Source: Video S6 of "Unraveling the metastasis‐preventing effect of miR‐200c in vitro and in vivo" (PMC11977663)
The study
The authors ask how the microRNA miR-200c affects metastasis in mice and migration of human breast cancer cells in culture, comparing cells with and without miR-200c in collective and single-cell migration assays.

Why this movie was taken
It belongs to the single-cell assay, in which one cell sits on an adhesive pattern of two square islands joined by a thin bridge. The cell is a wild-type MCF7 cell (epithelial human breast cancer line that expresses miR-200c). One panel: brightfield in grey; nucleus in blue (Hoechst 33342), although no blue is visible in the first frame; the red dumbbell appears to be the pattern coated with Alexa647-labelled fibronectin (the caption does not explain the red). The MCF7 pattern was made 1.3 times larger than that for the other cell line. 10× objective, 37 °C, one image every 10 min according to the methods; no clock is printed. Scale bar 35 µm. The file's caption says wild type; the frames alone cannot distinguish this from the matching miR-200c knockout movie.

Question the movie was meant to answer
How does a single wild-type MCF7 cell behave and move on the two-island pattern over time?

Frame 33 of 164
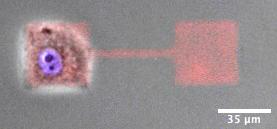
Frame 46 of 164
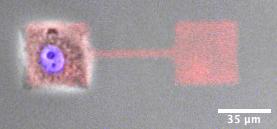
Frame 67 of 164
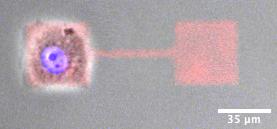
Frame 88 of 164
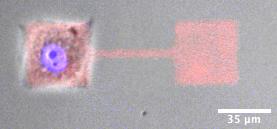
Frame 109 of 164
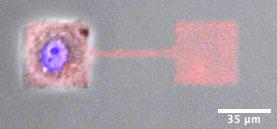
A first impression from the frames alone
The nucleus behaves as if it has two opposite resting orientations: one failed flip, then a completed flip. The notes treat the motion as rocking followed by a long turn. Across the whole movie, the orientation looks clustered. Around frames 75-122 the smaller nucleolus points roughly across the bridge axis, toward the lateral edge opposite the dark body's starting edge, with wavering. Around frames 145-164 it points roughly the opposite way, and the long axis is again mostly across the bridge. The turn passes fastest through the orientation parallel to the bridge (about 130-140). An earlier excursion (52-56) swung almost parallel to the bridge in the other direction and fell back. An elongated nucleus aligned by cell tension has head-tail symmetry, so two orientations half a turn apart would be equivalent. My inference is hopping between two such states, not drift or steady swirl. One cell with one completed flip could give this by chance.

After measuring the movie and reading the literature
One slow half-turn, but no proven two-state switch
The nucleus of one breast cancer cell sitting still on a square patch rocked for about 20 hours and then turned roughly half a circle once, and tracking every usable frame does not show that it was jumping between two preferred opposite orientations.

The two-state claim would need several crossings, many cells, and islands of other shapes or cytoskeletal perturbation. None is in these files. What follows is 1 wild-type cell and 1 completed turn.

This MCF7 cell stays on one square island while its nucleus turns. The nucleus has one large and one small nucleolus, so its head-tail orientation can be followed. I tracked both in 161 of 164 frames; three are saturated. Their separation is constant at 10.2 +/- 0.4 px and noise is about 5 deg. Texture registration agrees in direction (r = 0.86) but reads smaller angles during the turn. The rotation is real.

The first reader's sequence is roughly right. The nucleus rocks for nearly 20 hours, including an anticlockwise swing to 13 deg at frame 55 that falls back. It then turns clockwise from 98 deg at frame 117 to 273 at the last frame, about eight hours at the ten-minute interval in the Methods.

The two rest orientations are weaker. Before the turn the long axis averages 50, then 12, then 78 deg in successive stretches, and it lingers nearly parallel to the bridge at frames 51-58, the pose it supposedly rushes through. Afterwards it still moves at about 2-4 deg per frame and reaches the exact opposite pose only as the movie ends. The turn is close to constant in rate (4.65 deg per frame, R2 0.98), with a modest maximum mid-way.

Evidence runs both ways. Over the whole track, a half-turn-symmetric force improves on constant drift (P about 0.03; smaller in coarser bins). Leaving out the turn removes the effect (frames 1-122, P 0.55-0.90), though that shorter test has unmeasured, lower power. Shuffled walks cluster as strongly in 9-17% of cases, but only 2-7% among those visiting both ends. One event creates the second peak; a shallow well is neither shown nor excluded.

What drives the turn is untested. A dark peripheral body moves clockwise in the same hours, but earlier the two moved in opposite senses. Two bright spots beside the nucleus stay put, arguing against a rigid swirl if they lie inside the cell.

The knockout cell shows no half-turn but is a weak test; the MDA-MB-231 cell has no landmarks. The paper tracks position only and plots flat MCF7 traces in Fig. S4; Fig. 7 shows MDA-MB-231. The nearest paper opened describes rolling keratocyte nuclei. Rotation of interphase nuclei is established knowledge. This is one unreported example, not evidence for bistability.

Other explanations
1. Hopping between two half-turn-equivalent orientations, with or without drift (about 12%). For: whole-track fit above; long axis tracks the nucleolar line (offset 11 +/- 5 deg); axis means in 75-122 and 145-164 differ by only 13 deg. Against: 1 crossing only, still moving at the end, no well detected in frames 1-122, dwell near parallel at 51-58, aspect ratio only 1.18.

2. Whole-cell-content swirl carrying nucleus and dark body together (about 10% as the full account; partial coupling likelier). For: frames 117-145, nucleus about +130 deg and dark body about +83, both clockwise; heavily smoothed rates correlate at 0.8 after frame 66, though both series trend and lightly smoothed rates give only 0.33. Against: in frames 1-9 and 47-55 the nucleus went -55 and -43 deg while the body went +2 and +17. Two bright spots beside the nucleus stayed within about 1-2 px and ring texture showed no rotation, but the spots may be on the substrate and the ring test may lock onto fixed edges.

3. Steady uniform drift from frame 55: R2 0.89 but 24 deg residual, so not uniform.

4. Artefact such as track swap, stage rotation or splice (under 3%). Against: constant separation, visible size difference of nucleoli, stationary pattern and spots.

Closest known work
Nearest opened: PMC12582641, review of fish keratocytes in which the cell body, nucleus included, rotates with contracting stress fibres. Same: a nucleus rotates in a single cell. Differs: it rolls during fast migration, with no preferred orientations in the passages read. Left as new: only an unreported example of one in-plane half-turn in one immobile MCF7 cell on a square island. PMC3585413 and PMC8981897, opened: no matching passage on rotation. PMC6952994: seen in search only. Nuclear rotation in cultured interphase cells, attributed to dynein/microtubules or actomyosin, is established knowledge that I recall (Levy and Holzbaur; Kumar and Shivashankar) but could not open: two guessed ids failed and ten searches did not return them, so they are leads, not tests.

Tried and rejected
Nuclear mask before frame 20 failed because Hoechst was dim; axis used from frame 20 only. Knockout nuclear outline segmentation failed visibly and its axis values were discarded, replaced by the spot-nucleolus line. One-fold (with drift), three-fold and four-fold potentials, and a half-turn potential without drift, did not beat constant drift. Ring-texture rotation gave zero while its positive control, the nucleus, worked (0.86), but fixed edges could cause the zero. First import failed. Not run: power of the 1-122 subset test.

